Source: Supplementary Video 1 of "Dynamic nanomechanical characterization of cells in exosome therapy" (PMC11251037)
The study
The authors use 3D traction force microscopy to measure how human endometrial stromal cells pull on a soft gel, in a model where cells are exposed to mifepristone and later given stem cell exosomes.

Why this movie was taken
It covers the drug step only; no exosomes are present. Cells sit on a collagen-coated polyacrylamide gel (about 5.8 kPa) carrying a single layer of fluorescent beads, whose displacements give the stresses. Mifepristone is added at 8 min (dose given as 60 nM in the figure legend, 60 µmol/L in the methods). Left: computed stress map; arrows are in-plane stress (reference arrow 1200 Pa), and colour, from -120 to 120, is probably out-of-plane stress in Pa (the bar is unlabelled). Right: transmitted-light image, probably DIC, of the same field; scale bar 20 µm. The printed clock runs from 0 to 42 min; 22 frames imply about 2 min per frame.

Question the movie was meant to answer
Do the cell's traction forces and shape respond to mifepristone, and if so how and when?

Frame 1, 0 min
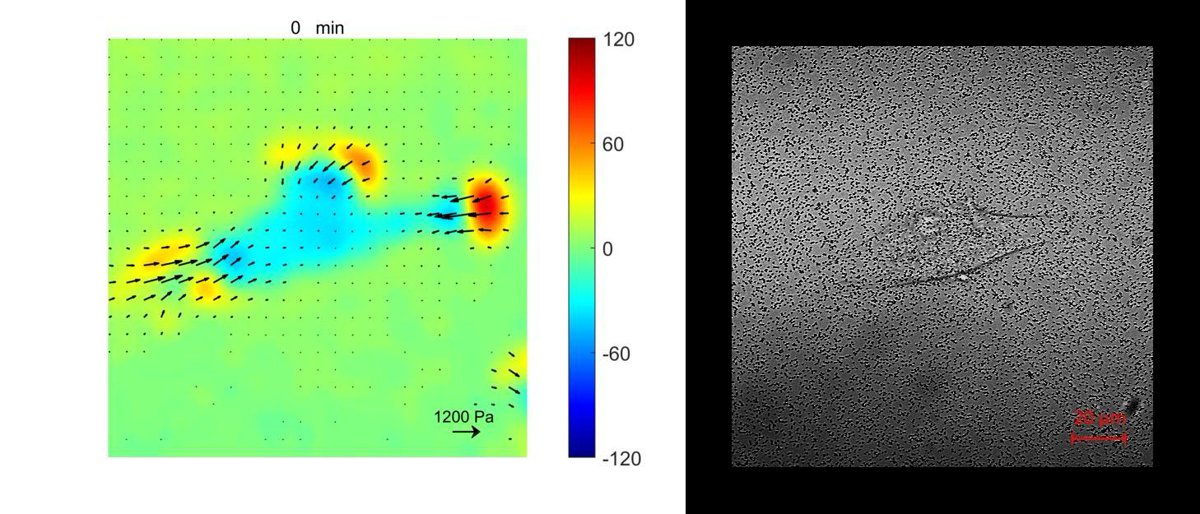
The system is a single human endometrial stromal cell, a fibroblast-like cell, spread on collagen-coated gel. In such cells, myosin II pulls on actin stress fibres, and integrin-based focal adhesions pass that tension to the collagen. The gel deforms until its elastic resistance balances the pull, so bead displacements report contractility.

Before any drug, the cell is polarized and already under tension. In-plane stresses point inward from its two opposite ends, reaching roughly the 1200 Pa reference, with a weaker third site along a lobe on one flank. The narrow extension concentrates its pull at one compact tip, while the opposite end spreads it over a broader area, probably across several adhesions. Out-of-plane stress is positive outside these sites and negative under the body. If positive means upward, the cell lifts the gel at its margins and presses down beneath its centre and nucleus, as other spread cells do. Transmitted light shows only faint, long edges among the beads. Stress at the field's margin probably comes from a neighbour.

Mifepristone, which blocks progesterone and glucocorticoid receptors, arrives at 8 min. Receptor-driven transcription usually takes longer than this movie to alter contractility, so a change within minutes would suggest faster signalling, toxicity or a disturbance from adding the drug. The frames until then give the baseline.

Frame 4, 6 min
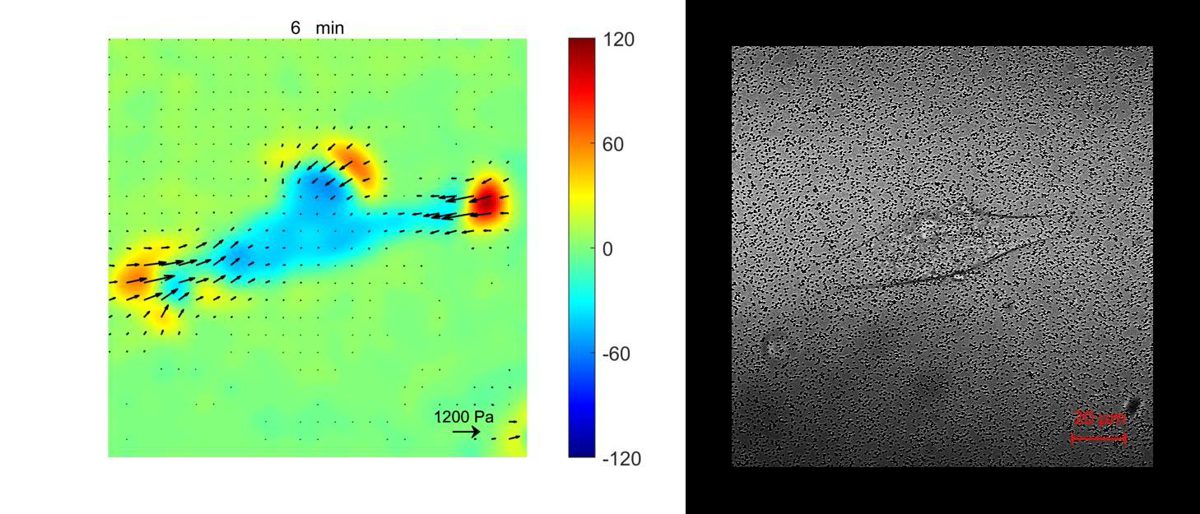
The cell is remodelling its grip before any drug arrives, moving the load at its broad end outward. Over 6 min, stress there shifts step by step to a more distal site: upward stress (if positive is upward) rises to roughly 60 to 70 Pa at the far end, a small downward patch appears just inside it, and the flank site nearer the body fades. In other fibroblast-like cells, such paired lifting and pressing marks an adhesion pulled inward by an obliquely angled stress fibre. Young adhesions near the edge have probably matured under myosin tension while older ones behind them were released.

The opposite tip keeps its strong, compact pull, and the lobe's traction and the downward stress beneath it increase slightly. The cell therefore redistributes force without relaxing, and transmitted light shows no clear change in outline. The neighbour's traction at the field margin also shifts. Because this baseline is drifting, a mifepristone effect must stand out from ongoing adhesion turnover.

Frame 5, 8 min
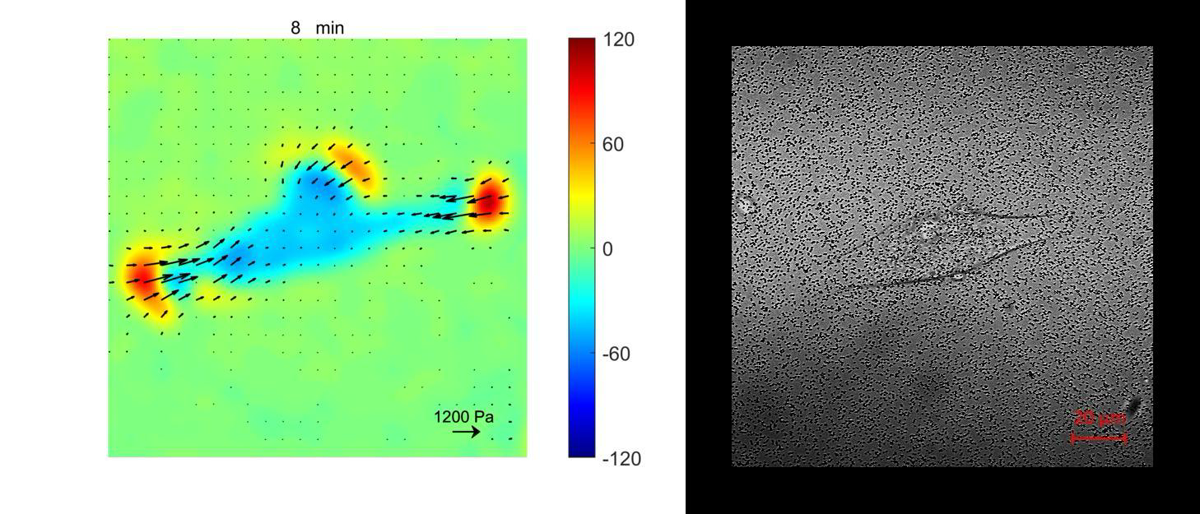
The cell finishes its baseline period by consolidating the grip at its broad end rather than pushing it further out. Upward stress there climbs from roughly 60 to 70 Pa to about 90 Pa. The separate weaker patch beside it merges into one crescent, and the peak shifts a few micrometres toward the body, so the outward move described earlier has stopped. The in-plane pull stays near the reference level and points more uniformly along the cell axis. Probably neighbouring adhesions now share load from one set of stress fibres, and the new adhesions are reinforcing under tension, or the whole patch is being drawn inward.

The opposite tip still pulls strongly, the lobe's lift eases slightly, and the outline shows no clear change. Traction from the presumed neighbour has nearly gone.

Mifepristone is only now being added, so this strengthening is most likely spontaneous. The cell enters treatment with one end still gaining force, making a later decline there ambiguous on its own.

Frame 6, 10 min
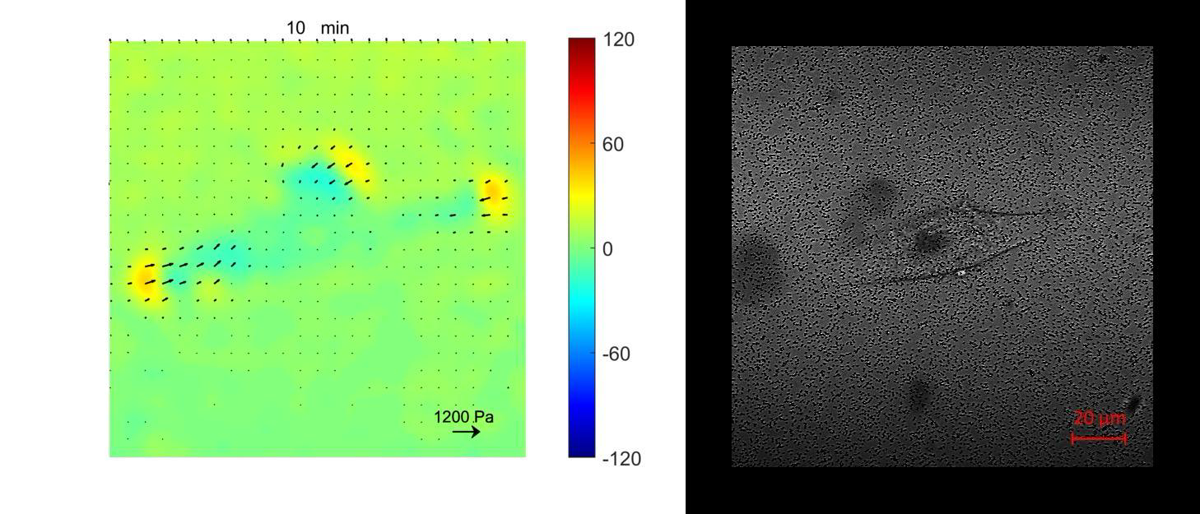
The cell abruptly loses more than half its traction within 2 min of mifepristone addition while keeping its main pulling sites. Upward stress (if positive is upward) drops from about 105 to 40 Pa at the compact tip and from about 90 to 40 Pa at the broad end. The in-plane pull shrinks and the downward stress under the body weakens. The lobe roughly halves, losing proportionally less, so its share of the load rises.

The gel itself springs back. In transmitted light its beads move away from the cell, by up to about 1 µm along the broad end and by a few tenths of a micrometre around the lobe. Refocusing would not give that outward pattern, so tension has really fallen. The same sites still pull inward, so adhesions have probably survived while actomyosin relaxed. In HeLa cells, blocking myosin II lowers traction in under 20 s [PMC3767655].

Receptor-driven transcription is unlikely to act this fast, and the usual mifepristone injury model takes 48 h [PMC7204211]. Rapid signalling to myosin, toxicity, solvent or fluid disturbance all remain possible: a brief stretch alone cuts traction by about 70% in bladder smooth muscle cells, with partial recovery within 5 min [PMC2917357]. Beads near the field margin also recoil slightly, so the presumed neighbour may have eased too.

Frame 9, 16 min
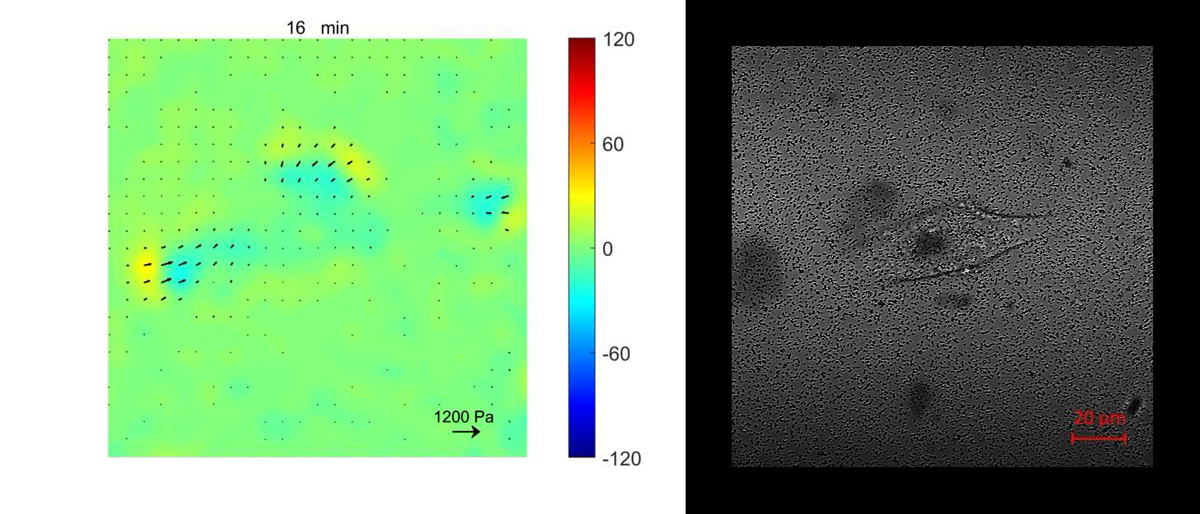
The cell goes on relaxing more slowly over the 6 min after the abrupt drop, and shifts what force remains. Along the process leading to the end nearer the lobe, gel beads recoil a further 0.2-0.4 µm toward the tip. Lift there (if positive is upward) falls in steps from about 40 to 15 Pa, and downward stress of about 20 Pa replaces it at the old site. The weak residual lift lies several micrometres further out, at the map's edge. The cell has probably passed load there from older adhesions to more distal ones, though the edge may hide part of the force.

The opposite end still pulls inward, but its in-plane stress eases by about a third. Its lift falls while downward stress just inside it deepens. The lobe pulls along a broader, weaker arc.

A faint field-wide offset fades in the same period and explains part of the lost lift, but not the bead recoil. The edge on the lobe's flank has not moved and the cell has not rounded. The opposite edge sits 1-3 µm nearer the body and its far stretch is harder to trace, which could be thinning, slight retraction or focus. Because force has not rebounded in 8 min, a passing mechanical jolt fits less well; mifepristone as the specific cause remains unproven.

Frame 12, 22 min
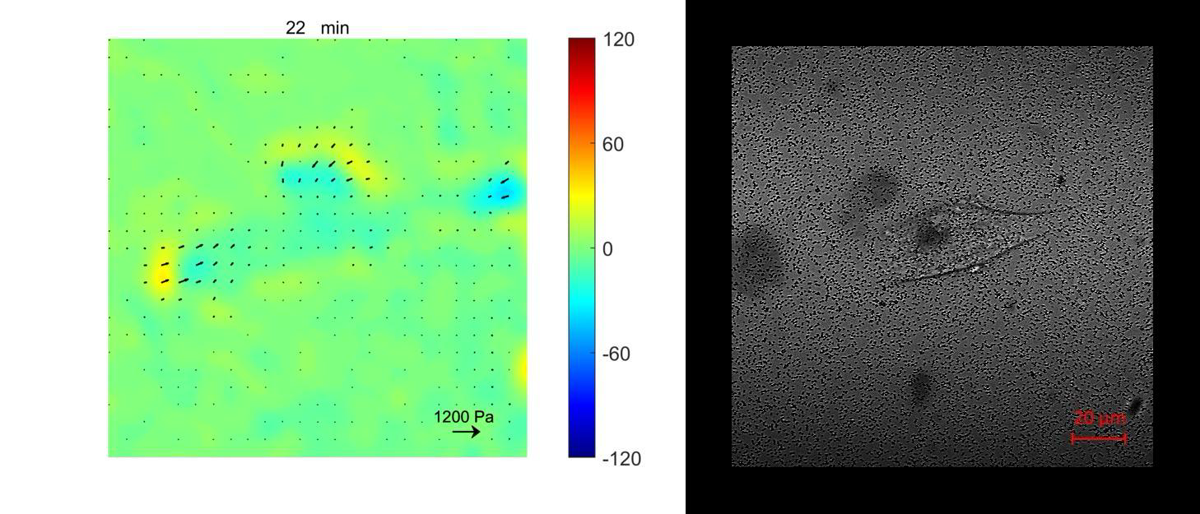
The cell has largely stopped losing tension and is now moving its grip along its long axis, while its body starts to shift toward the lobe's flank. By 22 min, the end farther from the lobe has moved its lift (if positive is upward) about 6 µm toward the body, mostly before 20 min. The lift stays near 30 Pa while the downward patch inside it weakens and spreads. Outer adhesions there have probably released or slid inward, passing load to those behind. In other cultured cells, adhesion proteins leave over roughly 7-28 min once Rho-kinase is blocked [PMC3767655], so slow turnover after a loss of tension is plausible.

At the end nearer the lobe, the downward patch moves about 6 µm outward to the map's edge and deepens from about 20 to 40 Pa. Beads at that tip are drawn about 0.3 µm back toward the cell while beads along the inner process recoil outward, which supports a handover to more distal adhesions. Any matching lift would be out of view.

The lobe's traction barely moves. The long edge on its flank has advanced about 1.5 µm since 16 min, relative to the beads, without rounding. The cell still renews its grip at its lower level of tension, resembling early migration more than toxic collapse, and mifepristone need not be driving it.

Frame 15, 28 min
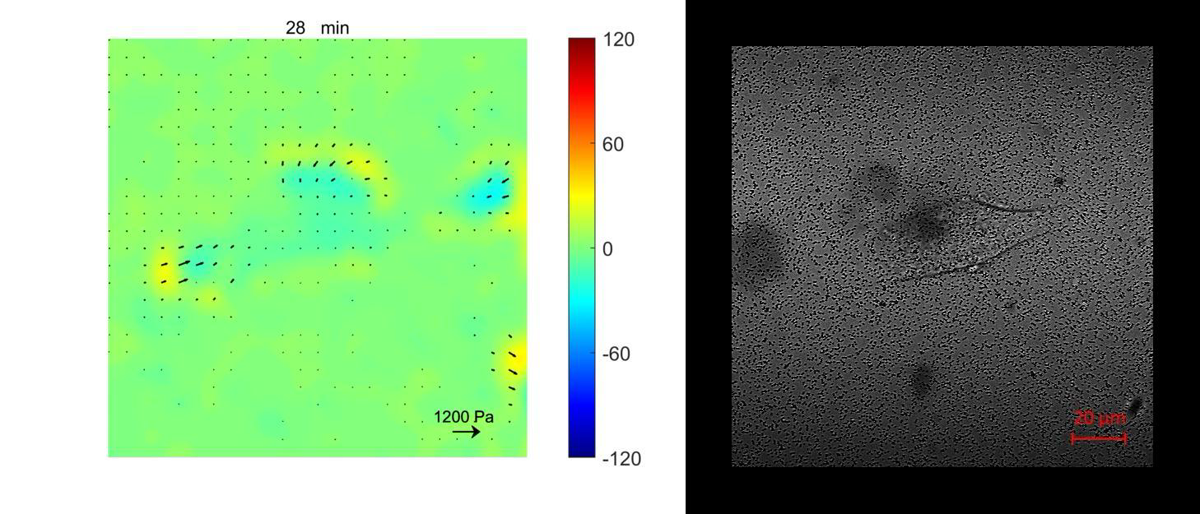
The cell gives up its outward reach at the end nearer the lobe and draws that grip back toward the body, while overall tension stays low. Between 24 and 28 min, the downward patch there moves about 5 µm inward and weakens from about 38 to 28 Pa. Lift of about 25 Pa (if positive is upward) enters view at the map's edge, supporting the earlier inference that it lay out of sight. Beads at that tip move outward again, so the outermost adhesions have probably let go and the pull has passed to inner ones.

The opposite end eases slightly, from about 32 to 25 Pa of lift, and its downward patch shrinks. The lobe barely changes, so map drift is unlikely. A separate pull strengthens at the field margin, probably from a neighbour.

The body keeps shifting sideways: the edge on the lobe's flank has advanced roughly 1 µm further since 22 min and the opposite edge follows slowly. Relative to debris fixed on the gel this is true cell movement, so the cell migrates or re-spreads at low traction. Twenty minutes after mifepristone, traction has neither recovered nor declined steadily. The darkening over the cell centre moves together with shadows lying off the cell, so it is not evidence of nuclear condensation.

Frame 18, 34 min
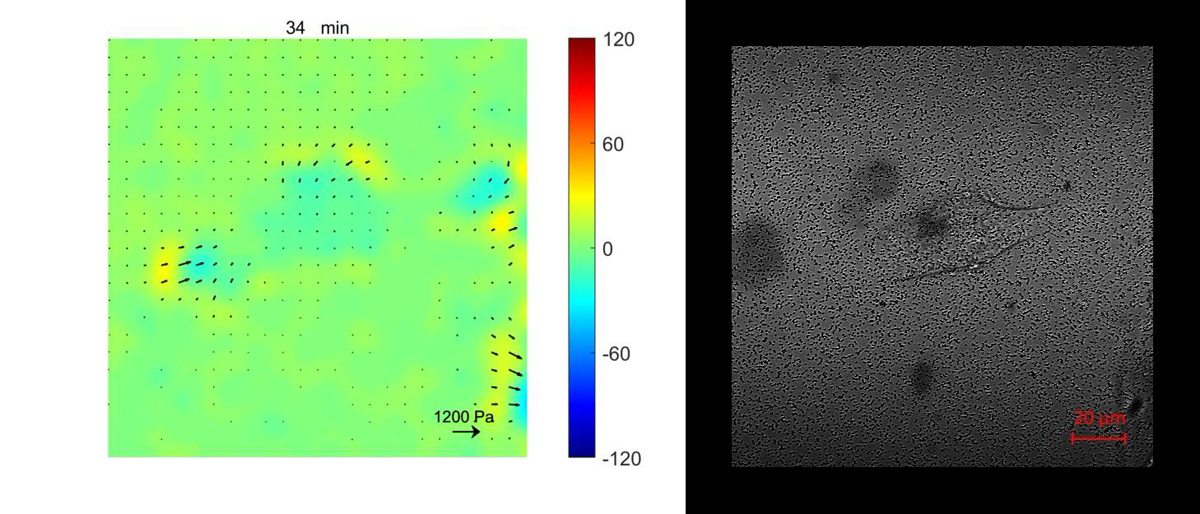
The cell holds a nearly steady, low tension while pull near the field margin strengthens. Between 28 and 34 min, the lobe keeps about 20 Pa of lift (if positive is upward) and a similar in-plane pull; only the downward stress beneath it becomes shallower and broader, so less load may be carried under the body. The end farther from the lobe keeps its inward pull and about 25 Pa of lift. At the end nearer the lobe, the downward stress eases slightly and the in-plane pull weakens.

Beside that end, a separate lift patch of about 30 Pa is present at 34 min. Its in-plane stress points out of the field, and gel beads along that margin move about 0.3 µm outward, so it more likely belongs to a neighbour than to this cell. Further from the cell, the presumed neighbour pulls progressively harder, toward a deepening downward patch. This argues against mifepristone uniformly suppressing contractility, though the neighbour may simply be reaching into view. The faint curved edge appearing there at 34 min could be that cell or a passing floating one.

The edge on the lobe's flank creeps forward by less than 1 µm, so the sideways shift slows but does not reverse.

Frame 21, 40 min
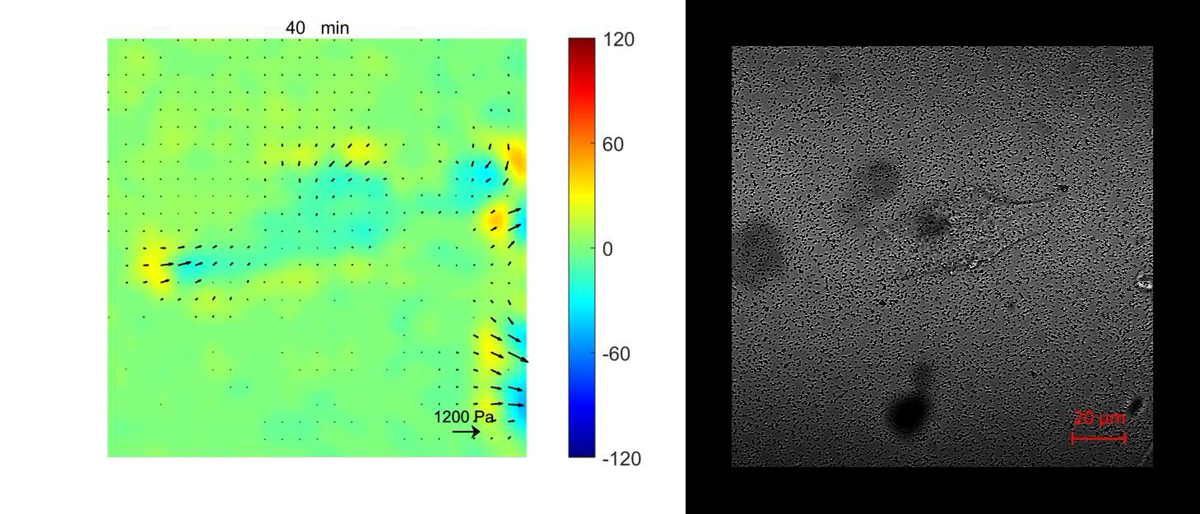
The cell extends its grip again at both ends and regains a little tension near the lobe, without returning to its pre-drug level. The end farther from the lobe holds about 27 Pa of lift (if positive is upward) while shifting it about 4 µm outward, half of that after 38 min, and its downward stress stretches back toward the body. Probably new distal adhesions take load through stress fibres running along the cell. At the end nearer the lobe, marginal lift rises from about 30 to 45 Pa, its paired downward patch deepens and the inward in-plane pull grows.

The lobe's lift spreads into two weak patches and its crest moves about 2 µm away from the body. The long edge on the same flank advances about 2 µm, faster than before. The cell is therefore shifting its body and its grip toward that side together, as a slowly migrating cell would.

The second patch beside the near end pulls out of the field toward a new downward patch, which fits a neighbour. The other presumed neighbour site also pulls harder, with in-plane stress now approaching the reference. Contractile remodelling thus continues 32 min after mifepristone, arguing against progressive toxic collapse but leaving the cause of the early drop open.

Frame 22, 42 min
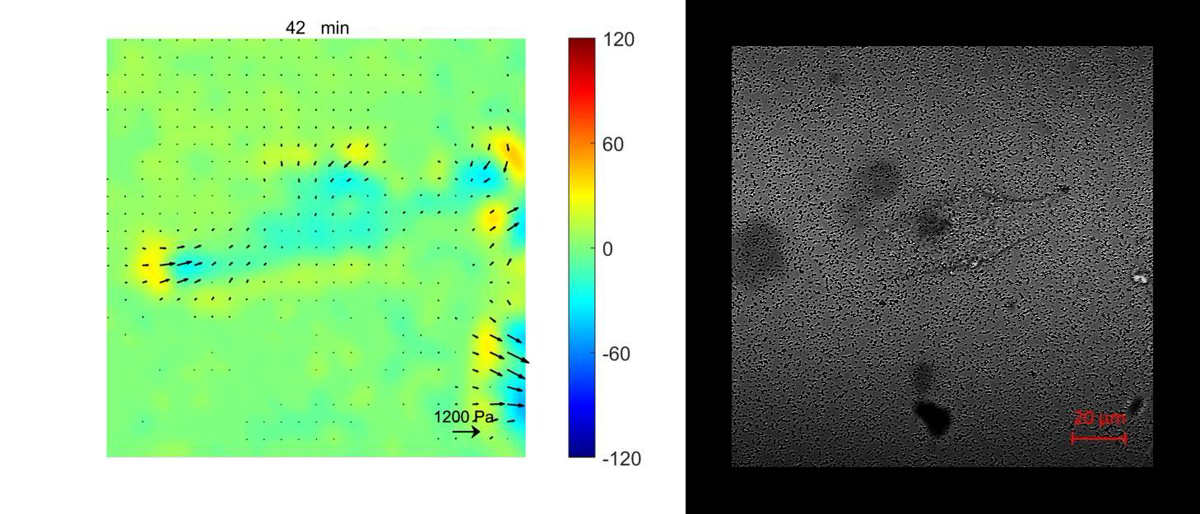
The cell ends the movie still far below its starting tension but pulling a little harder than 2 min before. At the end farther from the lobe, lift rises from about 27 to 31 Pa (if positive is upward), the in-plane pull grows, reaching more than half the reference at its strongest, and gel beads are drawn slightly toward the cell, so its new distal adhesions are probably bearing load. Beneath the lobe, downward stress deepens from about 20 to 26 Pa while lift barely changes. At the nearer end, marginal lift eases slightly to about 40 Pa and the downward patch shrinks, so the gain is not uniform. The presumed neighbour still pulls hard. The edge on the lobe's flank creeps on, without rounding.

Overall, this cell's traction fell sharply within 2 min of mifepristone addition and stayed well below baseline for 34 min, with a modest late regain to about its 10 min in-plane level at the far end and lobe. Meanwhile its body shifted several micrometres toward the lobe's flank. That pattern suggests reduced actomyosin tension with surviving, renewing adhesions. Without a vehicle control in this movie, it cannot assign the drop specifically to mifepristone.

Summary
This endometrial stromal cell, presumably through actomyosin, pulls inward on the gel at its two ends and, more weakly, at a flank lobe. Bead displacements report the balance between that pull and the gel's elasticity. From 0 to 8 min, before drug, the cell concentrated its broad end's grip into one strong distal site (lift about 90 Pa, if positive is upward), kept a compact pull of over 100 Pa at the other tip, and did not move. By 10 min, within 2 min of mifepristone addition, lift at both ends fell to about 40 Pa, in-plane pull shrank, and the gel recoiled outward by up to about 1 µm. Relaxation continued more slowly to 16 min, mainly toward the end nearer the lobe. From 16 min the cell stayed at low tension while its far grip moved inward, then outward. Its lobe-side long edge advanced about 5-6 µm by 42 min and the opposite edge followed by about 2 µm. Tension rose modestly after 34 min, to about its 10 min in-plane level at the far end and lobe. Traction at the field margin, probably a neighbour's, rose strongly after 28 min. Actomyosin tension probably fell while many adhesions survived and turned over.

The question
Traction: yes, it fell after addition, between 8 and 10 min, far beyond the 0 to 8 min drift. The outward gel recoil, seen independently in transmitted light, shows that it is not a focus artefact. It stayed well below baseline for 34 min, with partial late regain. The movie cannot attribute the fall to mifepristone, because it has one main cell and no vehicle control, and addition disturbed the image. The usual mifepristone injury model takes 48 h [PMC7204211], so this is a different, acute event.

Shape: no rounding. The lobe-side edge was still until about 16 min, then the cell slowly shifted toward that flank. This could follow from lower tension or be ordinary migration. The far stretch of the opposite edge became hard to trace, through focus, thinning or partial retraction, but the far end kept pulling, arguing against detachment there.

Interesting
1. The cell lost tension within 2 min, with its main pulling sites kept. Direct myosin II inhibition lowers traction in HeLa cells in under 20 s [PMC3767655], so the speed fits fast, non-transcriptional loss of myosin activity. A response to solvent or flow is also possible; after a brief stretch, bladder smooth muscle traction falls about 70% but partly recovers in 5 min [PMC2917357], unlike here. I am confident of the drop, not its cause. Test with vehicle and mock additions, a dose series, receptor knockdown and a live RhoA or myosin light-chain reporter.

2. The cell began shifting sideways only after its tension had fallen, at roughly 0.2 µm/min. Lower tension may free adhesions to turn over and let the flank spread. Confidence in the movement is high, in the link low; test with longer baselines, membrane labels and a low dose of a myosin inhibitor.

3. The presumed neighbour strengthened in the same medium while this cell stayed weak (34 and 42 min), although gel near its margin recoiled slightly at addition. Cells may differ in recovery, or the neighbour may simply have moved into view. A second outward-pulling site beside the near end makes late force there ambiguous. Confidence is moderate; test with wider fields and isolated cells.

4. The far end moved its grip about 6 µm inward by 22 min, then about 4 µm outward by 40 min, with lift staying near 25-30 Pa. Adhesions may slide or be replaced while local load is maintained. I am fairly sure of the shift, unsure of the mechanism; image paxillin and actin during traction measurements.

